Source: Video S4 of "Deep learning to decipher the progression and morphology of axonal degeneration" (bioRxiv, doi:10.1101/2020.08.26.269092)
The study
The authors grow primary cortical neurons from E14 mouse embryos (CD1) in a microfluidic device in which axons pass through microgrooves into a compartment separate from the cell bodies. They expose the axons to hemin, a product of red-cell breakdown used to model hemorrhagic stroke in vitro, and measure axon morphology with a neural network, the EntireAxon CNN.

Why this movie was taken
It is the highest dose in a series of 0, 50, 100 and 200 µM hemin; this one is 200 µM. Left panel: label-free phase contrast of living axons (10X objective). Right panel: the network's segmentation of the same field, with background black, axon dark grey, axonal swelling intermediate grey and axonal fragment light grey; these classes are software predictions, not stains. One frame every 30 min; the printed clock runs from 1.5 to 24.0 hours, apparently counted from hemin addition (recording began about 1 h after treatment). Scale bar 50 µm.

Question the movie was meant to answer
Does axon morphology change over 24 h in 200 µM hemin and, if so, how, when and where along the axons?

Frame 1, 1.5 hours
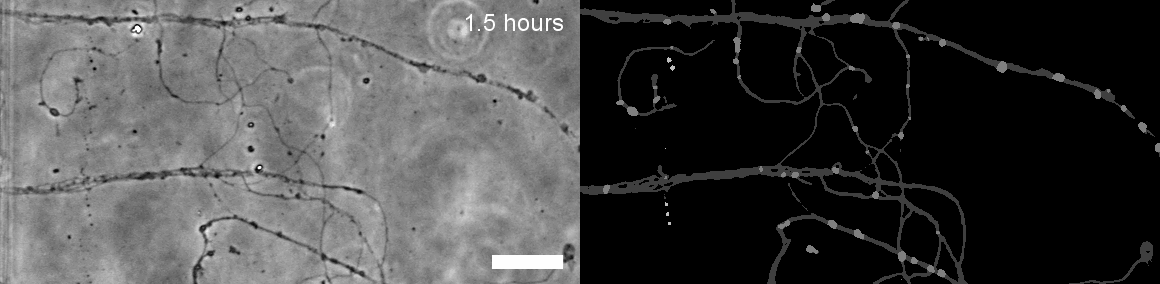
These are the distal axons of mouse cortical neurons, which have grown through microgrooves away from their cell bodies. They run as two or three thick cables, probably fascicles of several adhering axons, linked by thin single branches that cross and loop between them. Each axon normally depends on microtubule tracks that carry mitochondria, membrane and proteins to and from the distant soma, on a spectrin-actin cortex that holds its calibre, and on ATP-driven pumps that keep sodium and calcium low. Hemin, an iron-containing porphyrin, is known from other work to drive oxidative damage to lipids and proteins, which could undermine all three. The movie asks whether and where that damage becomes swelling and then breakage.

At 1.5 hours the network is still largely intact: the cables and most fine branches can be followed without gaps. Focal thickenings already sit along them, notably on the upper and lower cables, and the network calls many of these swellings. Some may be ordinary varicosities, organelle clusters or crossing points, and with no pre-treatment frame they cannot be assigned to hemin. Near the left side, a line of separate dots, partly classed as fragments, suggests that one thin axon had already broken up, possibly before treatment.

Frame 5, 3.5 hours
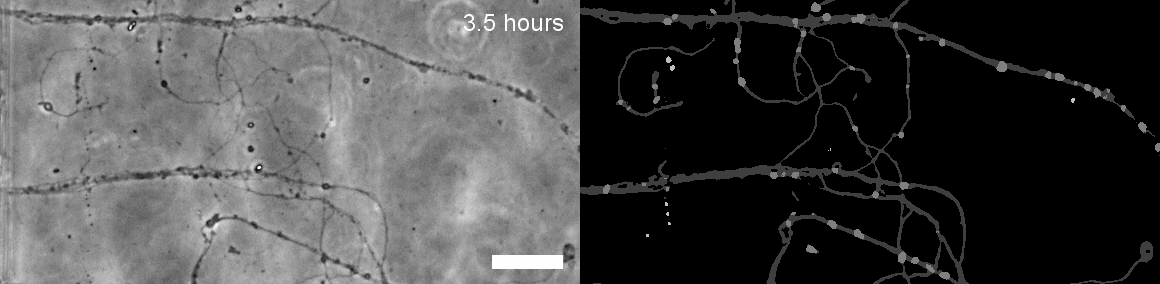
The axons are reshaping locally but not yet breaking, and one is still growing. The clearest case is on the branch leaving the middle cable. An elongated thickening rounds into a compact bead within half an hour while shifting toward the microgroove side, presumably somaward. It slides about 20 µm in all and has almost stopped by 3.5 hours beside a crossing axon, ring-like with a pale centre. A thin fibre remains beyond it. Either an axon tip is collapsing into a retraction bulb along a neighbour, or a swelling is being carried along one intact axon; the surviving fibre fits both.

The small looping axon at first runs into an upright, beaded process. By 2.5 to 3.5 hours a side branch leads away from it and extends, so growth machinery there still works even as the axon's bead turns ring-like. A bead also forms on the branch below the upper cable, and the bend of the lower axon thickens. Probably transport is jamming, or cortex and ion control are failing, at these spots. This field alone cannot assign that to hemin.

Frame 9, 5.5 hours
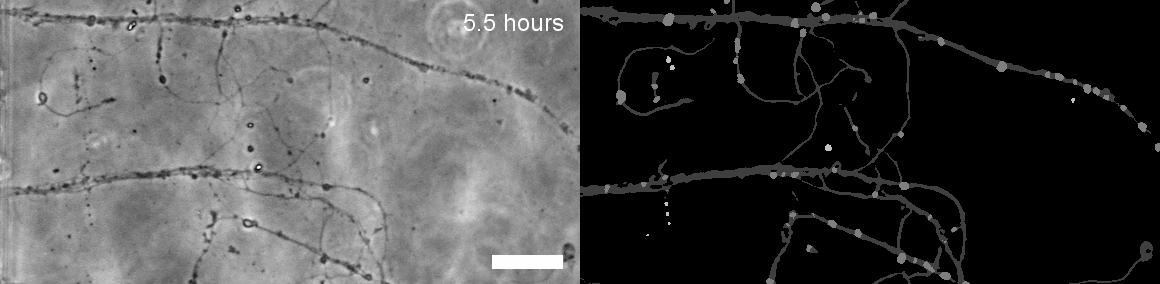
An axon in the lower fascicle is pulling away from the bend where it had thickened, while most other axons hold their course. The thickening rounds into a pale-centred bead by 4.0 hours and by 4.5 is drawn out into a rod along the axon. By 5.0 hours a pale-centred bulb sits roughly 10 µm beyond the bend, and by 5.5 hours it has moved another 13 µm and met an existing bead. Behind it remain only a thin strand and a dark remnant. This suits loss of adhesion or breakage at the bend, followed by actomyosin-driven retraction that gathers axoplasm and membrane into a bulb; a swelling travelling along an intact axon is the alternative.

The middle-cable bulb has stayed put, its centre darkening, so its slide ended. The small looping axon's free tip has advanced by up to about 10 µm, so some growth machinery still works. The gaps newly called in fine branches shift between frames over fibres that remain faintly visible, so they do not show fragmentation.

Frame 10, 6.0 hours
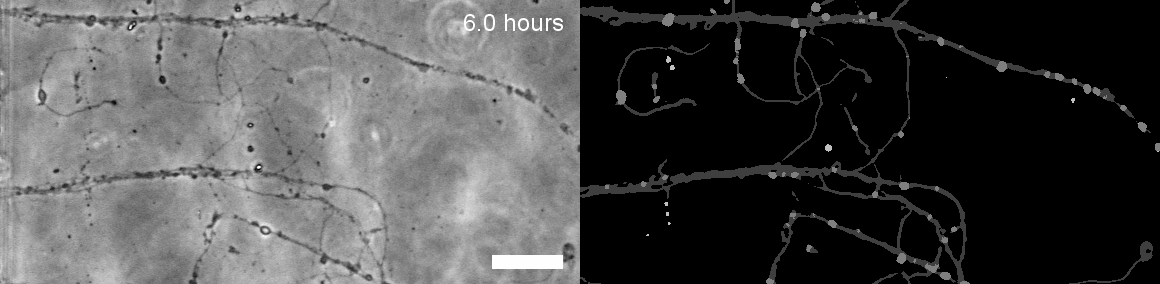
The retracting bulb on the lower fascicle has run past the bead it met at 5.5 hours, which tells us more about how these axons are bundled. The bulb moved another 13 to 14 µm away from the bend, keeping the pace of the previous half-hour, while the bead stayed where it was and now lies behind it on a continuous thin fibre. Contact with the bead therefore did not slow it. The bead probably belongs to a companion axon, with the bulb being the end of a neighbour retracting along it. A mobile swelling squeezing past a fixed thickening inside one axon is still possible, and the surviving fibre keeps that alternative open. The network keeps its swelling label near the stationary bead and seems to miss the bulb.

The small looping axon's tip has condensed into a dark bead without clear further advance, so its growth may be stalling. One beaded fibre above the middle cable looks fainter between its beads, possibly thinning, but one frame cannot establish breakage. The main cables keep their course.

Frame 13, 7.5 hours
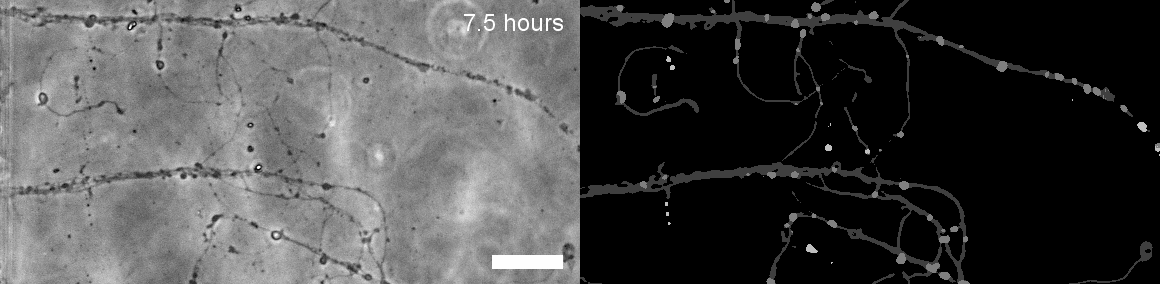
A fine branch fails in this interval while swellings elsewhere slide and merge. The strand running obliquely into the middle cable is still continuous at 6.5 hours, faint at 7.0 and gone by 7.5, leaving separate beads: probably it thinned until it parted.

On the branch below the upper cable two beads move toward each other. They nearly touch at 7.0 hours and by 7.5 one larger, pale-centred bulb has replaced them, with a faint fibre persisting beyond. Because the upper bead was moving away from the cable, two mobile swellings fusing on one axon fit at least as well as a retracting end collecting a swelling.

The lower-fascicle bulb covers only about 9 µm in 1.5 hours, so contraction is weakening or adhesion holds it. The small looping axon's tip spreads and advances several micrometres by 7.0 hours, so its growth had not stalled. The trunks of the main cables remain traceable, but at the upper cable's far end the faint link between the last two dark pieces is no longer seen, and the network begins to call them fragments.

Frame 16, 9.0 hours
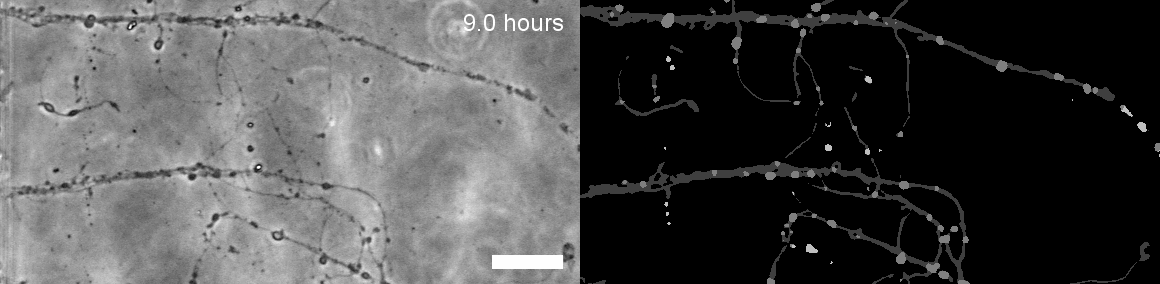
The small looping axon is now giving up its thin arm. Its ring-like bead holds position until 8.5 hours while the faint arc beyond it fades. By 9.0 hours the bead has stretched and shifted about 7 µm along the loop toward the tip, and a second swelling appears ahead of it. Probably the arm failed or detached and the remaining segment is contracting, pushing axoplasm into beads. The arm runs up toward the upper cable, so if it was the link to the soma, this is a severed piece shortening from its cut end. The tip shows no net advance, so growth has stalled.

The merged bulb below the upper cable pauses until 8.0 hours, then moves about 13 µm toward the cable, so these axons can move in bursts. The lower-fascicle bulb is nearly stationary. Under the middle cable two dark beads draw together and are one larger round body by 8.5 hours, so swellings fuse on the cables too. The network still marks a swelling where the upper bulb had been and faintly traces the lost arc, so its labels lag. The cable trunks keep their course but are becoming more beaded.

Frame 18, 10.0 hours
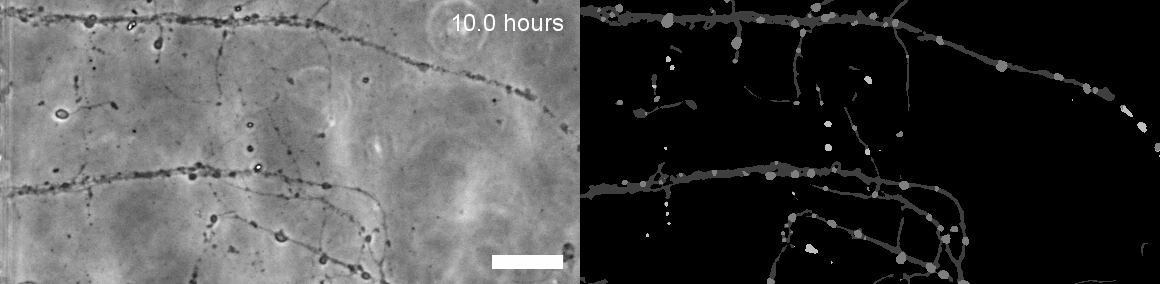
The small looping axon has drawn its axoplasm into one bulb. Its two swellings move toward each other and by 9.5 hours are replaced midway by a single large, rounded body with a strong phase halo, leaving a small dark remnant at the old bead's place. A thread runs from the bulb to the unmoved tip. The bulb then barely changes through 10.0 hours, so the fast phase took under half an hour. Local tension and a weakened cortex could let membrane and fluid round up this way, probably with water entry if ion pumps are failing, though redistribution alone could suffice. The fixed tip suggests that its adhesion holds while the trailing end collapses.

Elsewhere, the bulb below the upper cable pauses again. The lower-fascicle bulb shifts only a few micrometres after 9.5 hours, too little to show that retraction has resumed. Several fine branches are fading into lines of separate beads, and the network loses more of them. The main cable trunks keep their course but grow more beaded, and the upper cable's far end is a row of separate pieces that the network calls fragments.

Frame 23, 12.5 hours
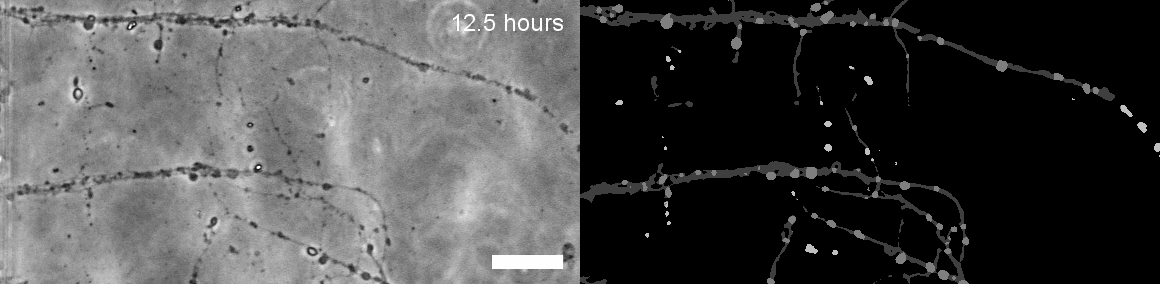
The small looping axon has broken in two, the clearest separation so far. At 10.0 hours a thread still joins its bulb to the tip. By 10.5 hours a gap has opened in it, leaving the tip on a short stub while the bulb's strand curves to the neighbouring upright, beaded process. At 1.5 hours the loop ran visibly into that process, so this is probably its older branch. The bulb waits until 11.5 hours, then jumps about 14 µm along that strand by 12.0 and settles against the process. Probably the thinned axon snapped under tension, then adhesion gave way and the strand contracted or recoiled. The isolated tip keeps its shape, so separation has not yet meant disintegration.

The lower-fascicle bulb's stall was only a pause: it retracts roughly 20 µm between 10.0 and 11.0 hours, passing a second fixed bead, then almost stops. On the middle cable a compact dark bead becomes a broad, pale, diffuse patch between 10.0 and 10.5 hours, perhaps by swelling, leaking or flattening. The trunks are turning into rows of beads with widening gaps. The network poorly captures the jumping bulb, so it undercounts this swelling.

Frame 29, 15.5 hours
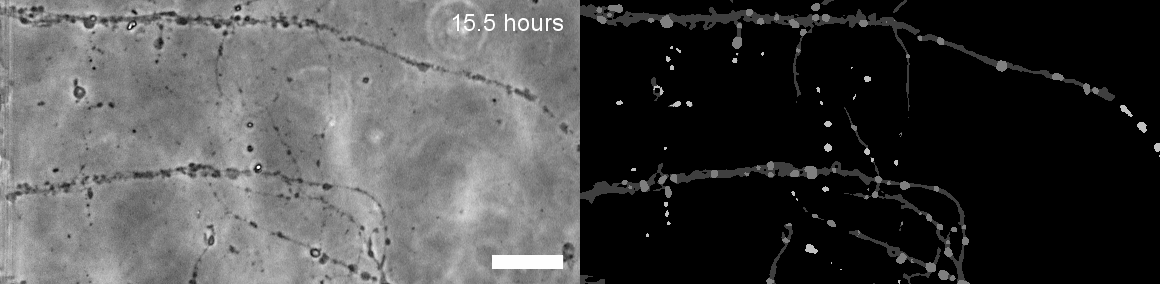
Few axons move in these three hours, but two large swellings give way. Under the middle cable, the round dark body shrinks to a small remnant between 13.5 and 14.0 hours. The bulb below the upper cable loses its bright halo and turns ragged between 14.5 and 15.0 hours, without travelling. Neighbouring structures stay sharp, so both have probably lost volume; in injured sympathetic axons, swellings of this kind rupture and release their contents (PMC7508847), but phase contrast cannot show leakage.

At the lower fascicle's bend, a pale-centred bulb holds until 14.0 hours, shifts roughly 8 µm down the process below by 14.5, then creeps. It moves in the opposite direction to the bulb that left this bend earlier. Two ends drawing apart favour breakage there over simple detachment, although two neighbouring axons remain possible.

The isolated tip and the bulb beside the upright process keep their places, the bulb's interior becoming duller. By 15.0 hours the network changes the tip and part of that bulb's rim from axon to fragment; the tip separated four hours earlier, so this is delayed recognition. The cable trunks are now largely rows of beads.

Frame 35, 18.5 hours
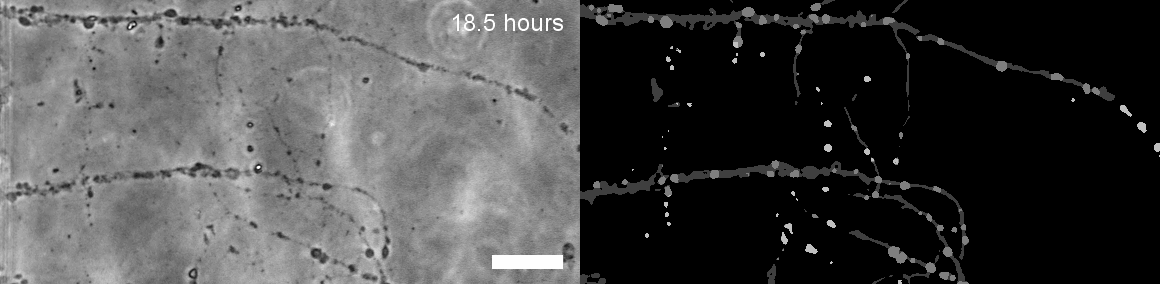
The process below the lower fascicle's bend is retracting in stages and leaving debris behind. Its pale-centred bulb backs about 7 µm by 16.0 hours, creeps until 17.0, then slides another 15 µm or so by 18.0 and nearly stops. Dark remnants persist on its old path, where the network switches from continuous axon to separate fragments. This supports breakage at the bend: probably an end still under tension pulls free of successive adhesions and sheds pieces that stay stuck.

A second retraction begins on the middle cable's curved arm. From about 17.5 hours a long dark body draws out of the junction with the lower axons and moves some 8 µm up the arm between 18.0 and 18.5. On the inner strand beside it, a spindle-shaped swelling with a tail rounds into a compact ball by 17.0 hours.

The bulb beside the upright process holds position but loses its bright-centred ring between 16.0 and 17.0 hours, leaving a small, irregular remnant. Nearby structures stay sharp, so this is probably leakage or membrane rupture rather than defocus. The network relabels it as axon, which is not recovery. The other lower-fascicle bulb becomes denser and lumpier with little travel.

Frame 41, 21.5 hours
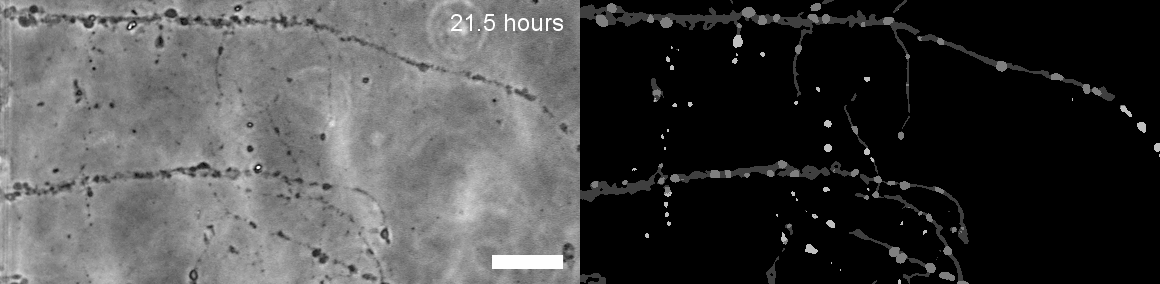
The distal arm of the middle cable, where it curves down toward the lower axons, goes on shortening. Its pale-centred terminal bulb backs roughly 10 µm up the arc toward the cable, most of it by 19.5 hours, taking in a small bead on its path, then creeps and nearly stops. From 19.0 hours no fibre is visible between the bulb and the junction it left, which favours a true axon end pulled by residual tension over a swelling on an intact axon. The arc behind the bulb stays traceable but thinner.

Beside it, the compact ball on the inner strand shrinks to a small remnant between 18.5 and 19.0 hours while its neighbours stay sharp, probably another loss of volume. On the fine branch hanging from the upper cable, a bead slides about 17 µm toward that cable between 19.5 and 21.0 hours and fuses with a fixed bead, so force is still being generated late. The first lower-fascicle bulb has lost its pale centre by 19.5 hours.

The network now calls the bulb below the upper cable a fragment, hours after it turned ragged. The cable trunks remain rows of beads.

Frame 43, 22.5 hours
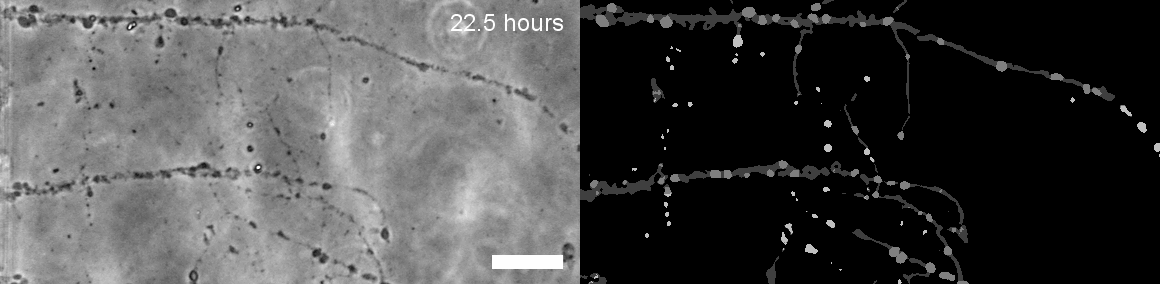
The axons have almost stopped moving: over this hour no bulb travels and no new gap opens in phase contrast, and the changed area between frames is a small fraction of what it was through most of the day. The terminal bulb on the middle cable's curved arm holds its place, its pale centre varying only slightly, so its shortening has halted. The thinned arc behind it remains traceable. The bulb below the lower fascicle's bend also stays put and keeps its pale centre. Probably the remaining tension is balanced by adhesion, or the contractile machinery is running out of ATP; earlier pauses lasted hours before a sudden slip, so this stillness need not be final.

The network calls more of the debris above that lower bulb fragment by 22.0 hours, although its shape barely changes. This resembles the earlier delayed recognition of pieces already separated, rather than new breakage. The main cables keep their courses as rows of dark beads; whether axons inside them are still unbroken, transport cargo or hold their ion gradients cannot be told from phase contrast.

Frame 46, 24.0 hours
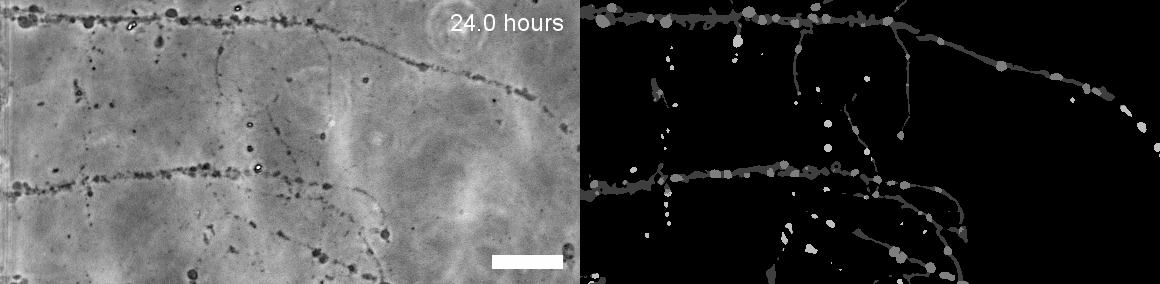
The axons hold their places for another 90 minutes, making about two and a half hours without visible retraction, but one swelling still changes. The bulb below the lower fascicle's bend keeps its pale centre at 23.0 hours, then fills in dark by 23.5 and stays so at 24.0. Focus elsewhere does not change, and the terminal bulb on the middle cable's arc keeps its contrast, so this is probably a change in that bulb's volume or membrane rather than an optical one. The first bulb on this fascicle lost its pale centre in the same way hours before. The debris stays attached. Near the upright process the network alters its fragment labels while the matching dark spots barely change, so this is neither fresh breakage nor clearance. Either adhesion now balances tension, or the axons can no longer power contraction; stillness alone cannot separate survival from death.

The cables end as strings of dark beads on unchanged courses, the far end of the upper one as separate pieces, and a bundle can hide broken axons. Over 24 hours, swellings formed, slid, fused and in several cases gave way, thin branches broke or retracted in bursts, and some left fragments.

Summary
Cortical axons far from their cell bodies depend on microtubule transport, a spectrin-actin cortex and ATP-driven ion pumps. Hemin kills cultured cortical neurons in a dose- and time-dependent way (PMC12121490), and iron-driven oxidative damage could undermine all three. At 1.5 hours the fascicles and most fine branches were traceable, though already beaded. From about 2 to 9 hours swellings rounded, slid in bursts and fused, some probably being retracting axon ends. The small looping axon still extended a side branch until about 7 hours, then lost its thin arm, rounded up by 9.5 and snapped by 10.5. One fine strand parted between 6.5 and 7.5 hours, and others faded into dots. The cable trunks grew steadily more beaded until about 15 hours. An axon probably broke at the lower fascicle's bend: one bulb left it from 5.0 hours and another moved the opposite way between 14.0 and 18.0, leaving attached debris. From about 10 hours several swellings abruptly lost their compact or bright-rimmed form. The middle cable's arm retracted between 17.5 and 21 hours, and little moved after 21.5.

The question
Yes, axon morphology changes, and the movie shows this clearly. Swelling and sliding dominate the first 9 hours (1.5 against 6.0 hours); fine branches fade or break from about 7 hours, with the clearest gap at 10.5; debris accumulates around the lower bend by 18.5. Damage is staggered and starts at particular sites, especially thin branches, bends and free ends, while thick fascicles keep their outline but become rows of beads.

The untreated (0 µM) movie of the series supports a hemin effect. There axons keep growing for 24 hours: the network's axon area rises about 3.7-fold with almost no fragments, whereas here it falls by about 38% and the fragment area rises about 17-fold. Swellings are present from the start in the untreated field too, so beads alone are not a sign of hemin. The 50 and 100 µM fields lose about 30% and 34% of axon area and also gain fragments. These are single fields of different starting density, without pre-treatment frames, so they show a direction, not a measured dose effect. Fragment timing is also uncertain, because network labels can lag phase contrast by hours.

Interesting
1. Bulbs and swellings move in jumps separated by pauses of up to hours. Some look like true axon ends: no fibre is visible beyond the middle arm's bulb after 19.0 hours. Others, such as the two beads that met on the branch below the upper cable at 7.5 hours, may be swellings moving along an intact axon, as another 200 µM movie of the series appears to show. I am confident of the pattern, but not of the mechanism. Imaging every minute with sparse membrane labelling, actin and adhesion reporters, with and without blebbistatin, would separate these.

2. Fine branches fail while fascicles bead in place. Bundling may protect axons, or merely hold broken ones in line: the network still draws the cable trunks as nearly continuous at 24.0 hours although phase contrast shows separated beads. The visible difference is fairly certain, protection is a guess. Sparse labelling of single axons inside bundles would tell.

3. Swellings give way one by one, often within half an hour: under the middle cable (13.5 to 14.0 hours), below the upper cable (14.5 to 15.0), beside the upright process (16.0 to 17.0) and on the inner strand next to the curved arm (18.5 to 19.0). In injured sympathetic axons, calcium-rich swellings grow and rupture before the axon falls apart (PMC7508847), and in sensory axons ATP loss and calcium entry precede loss of membrane integrity (PMC8612704). Rupture is likely but not shown here, since flattening could look similar. Cytosolic GFP, a calcium reporter and a membrane-impermeant dye would show whether they leak, and whether calcium rises first.

